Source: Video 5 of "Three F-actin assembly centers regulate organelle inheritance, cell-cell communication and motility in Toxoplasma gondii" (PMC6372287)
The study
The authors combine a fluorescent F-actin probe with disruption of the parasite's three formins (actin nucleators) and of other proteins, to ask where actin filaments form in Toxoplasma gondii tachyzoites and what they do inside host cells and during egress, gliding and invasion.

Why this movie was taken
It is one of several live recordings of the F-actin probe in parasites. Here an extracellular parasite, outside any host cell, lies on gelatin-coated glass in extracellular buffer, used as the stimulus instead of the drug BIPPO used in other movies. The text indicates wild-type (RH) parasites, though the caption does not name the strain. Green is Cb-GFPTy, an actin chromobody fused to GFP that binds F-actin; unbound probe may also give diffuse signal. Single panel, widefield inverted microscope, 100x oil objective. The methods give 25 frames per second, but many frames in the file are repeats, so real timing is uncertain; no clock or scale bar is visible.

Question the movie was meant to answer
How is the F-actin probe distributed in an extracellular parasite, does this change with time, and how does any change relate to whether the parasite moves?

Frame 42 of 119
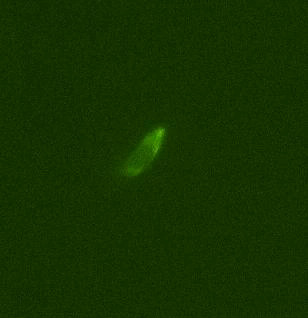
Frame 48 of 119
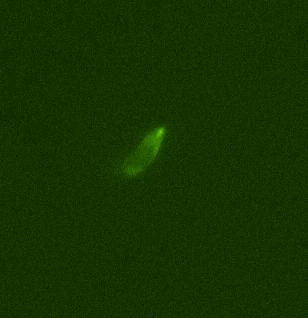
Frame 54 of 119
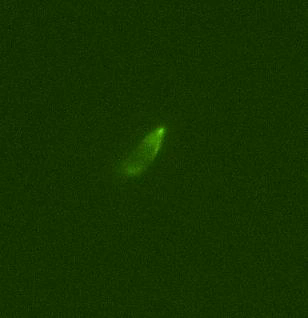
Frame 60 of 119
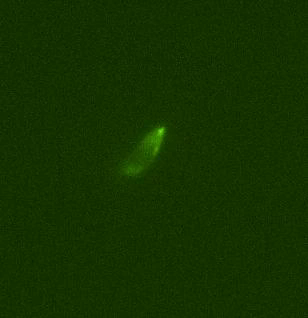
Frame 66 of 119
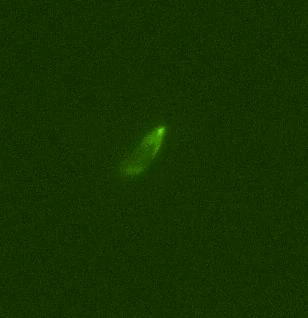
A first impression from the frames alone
F-actin probe loads into one pole of an extracellular parasite without a gliding stroke. Frames: a compact chromobody spot is distinct by 48, just inside the tapered pole, and brightens and broadens to the end while the parasite shows no clear glide. By the earlier measurements, the spot-bearing end rises from about a fifth to nearly 40% of the cell's signal. Established: stimulated wild-type parasites collect chromobody at the basal pole, and myosin A moves filaments rearward. Inference: polar loading does not require effective locomotion. Filaments may move without being coupled to the gelatin, or may assemble at the pole faster than they leave. This is the main answer to the movie's question, but it is one cell with no moving phase for comparison.

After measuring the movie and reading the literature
Actin gathers at one end before gliding
In one Toxoplasma parasite lying almost still on glass, an actin-binding probe gathers into a bright spot at one end without a glide, which is the result the authors themselves reported from this movie.

One Toxoplasma parasite, the only one in this movie, gathers the actin probe at its tapered end without gliding. The authors filmed it to show that, and said so.

What the movie cannot test comes first. It has no pole marker, reference dye, inhibitor or mutant. Transport, uncoupling and even which end is basal are therefore inferred here, not seen.

The file contains 20 distinct images. The smoothed peak rises from about 100 before frame 47 to 189 at the end. The share of signal in the end fifth goes from 0.19 to 0.28. The first reader's rise from a fifth to nearly 40% is not reproduced with any single definition.

The time course has two parts. Between frames 41 and 77 the spot sharpens while the tip's total signal hardly changes. Blurring those later frames recovers the early appearance, so a focus change or compaction is enough to explain this part. From frame 77 the tip gains about 20% while the neighbouring cap and rear lose 12% and 21%. This gain has the same sign in 5 of 5 window sizes and survives blurring to the early width. It is the part that supports real accumulation, although a full tilt model was not tested.

"No glide" is right, "still" is not quite. Both ends shift about 5 pixels toward the spot, some 8% of cell length, and no landmark separates creep from stage drift.

Polar spots form in 4 of 4 probe movies opened. None of the other movies uses this buffer, so the non-motile case itself is not repeated. In video 4 a stable spot precedes the large swing, but that cell had already shifted, neighbours moved too, and the spot fades and returns, so it is weak support.

The source paper prints this cell as Figure 6E and concludes that actin flows non-productively, without GAC engaging filaments and adhesins. In stimulated parasites the basal dot needs FRM1, MyoH and MyoA, but not GAC or coronin. Later work agrees that calcium signalling drives posterior accumulation, and that Pcr2 knockouts keep it despite faulty movement.

I accept the authors' explanation at about three in four. An apical spot remains possible at about one in ten, because a spot-first shift would be odd for a basal spot. A pole marker, a reference dye and fixed beads would settle it. What remains beyond the paper is a caution about one example cell.

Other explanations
1. FOCUS OR TILT. For: blur alone accounts for the early peak and width; widefield; no reference dye. Against: late tip gain survives blur matching, is seen in 5 of 5 windows, and the mid-body does not narrow (21.4 to 23.7 px). Blur is not a full tilt model. As whole cause about 12%; as contributor to the early phase about 60%.

2. LOCAL ASSEMBLY or retention rather than transport. For: no travelling filament or ring is resolved. Against: the paper's basal dot needs MyoH and MyoA, under BIPPO rather than this buffer. About 10%; this movie cannot separate it.

3. APICAL SPOT (conoid or IMC start, as in MyoA-KO, Figs 7G and 9C). For: tapered end, spot-first shift, no marker. Against: the authors mark it basal (Fig 6E), and AMA1-marked BIPPO-treated parasites show a dot at a narrow basal end (Fig 7B; Fig 7 supplement 1). About 10%.

4. BLEACHING OR DISPLAY SCALING. Against: constant background and opposite trends along the cell. Under 3%.

Rivals 2 and 3 can overlap, so the figures are not exclusive.

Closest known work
Nearest: PMC6372287 (opened; source): same cell, same result and same "non-productive flow" interpretation. What is left as new is only the measured two-phase time course and small spot-first shift in one cell.

PMC6893294 (opened passages): unstimulated extracellular parasites show bidirectional flow; calcium signalling gives posterior accumulation, disrupted without MyoA. Differs in stimulus and cells.

PMC9436145 (opened passages): Pcr2 knockouts stutter yet keep ionophore-induced basal accumulation. Independent separation of loading from persistent movement; differs by being a mutant.

PMC5375643 (opened passages): introduces the probe; ADF loss gives posterior and weaker apical accumulation. Differs: mutant, no loading time course.

PMC11631758 (opened passages): actin flow and recirculation in extracellular parasites. Differs: speckle labelling, drug-stabilised bundles.

PMC13518913 (opened passages): basal relocation in egress, motility blocked without PCKMT. Differs: egress, mutant.

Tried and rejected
A 25-fps time base: rejected (20 distinct images; the figure spans 6 s). A rise from a fifth to nearly 40%: not reproduced in the end fifth or in 5 windows. Pure blur for the late phase: rejected by matched blurring; for the early phase it is sufficient and NOT rejected. Video 4 as a clean case of spot before any movement: weakened, since the cell had already shifted and neighbours moved too. Negative control in video 3: 1 cell without a spot stays at 0.13-0.17 in its brighter end fifth (frames 205-337; peak/median 1.35-1.60), while a neighbour's peak/median rises from 2.8 to about 10, with a noisy end share of 0.14 to 0.44. Segmentation there merges cells in early frames; those rows were discarded. Videos 6 and 7 not opened: RICM without the probe.

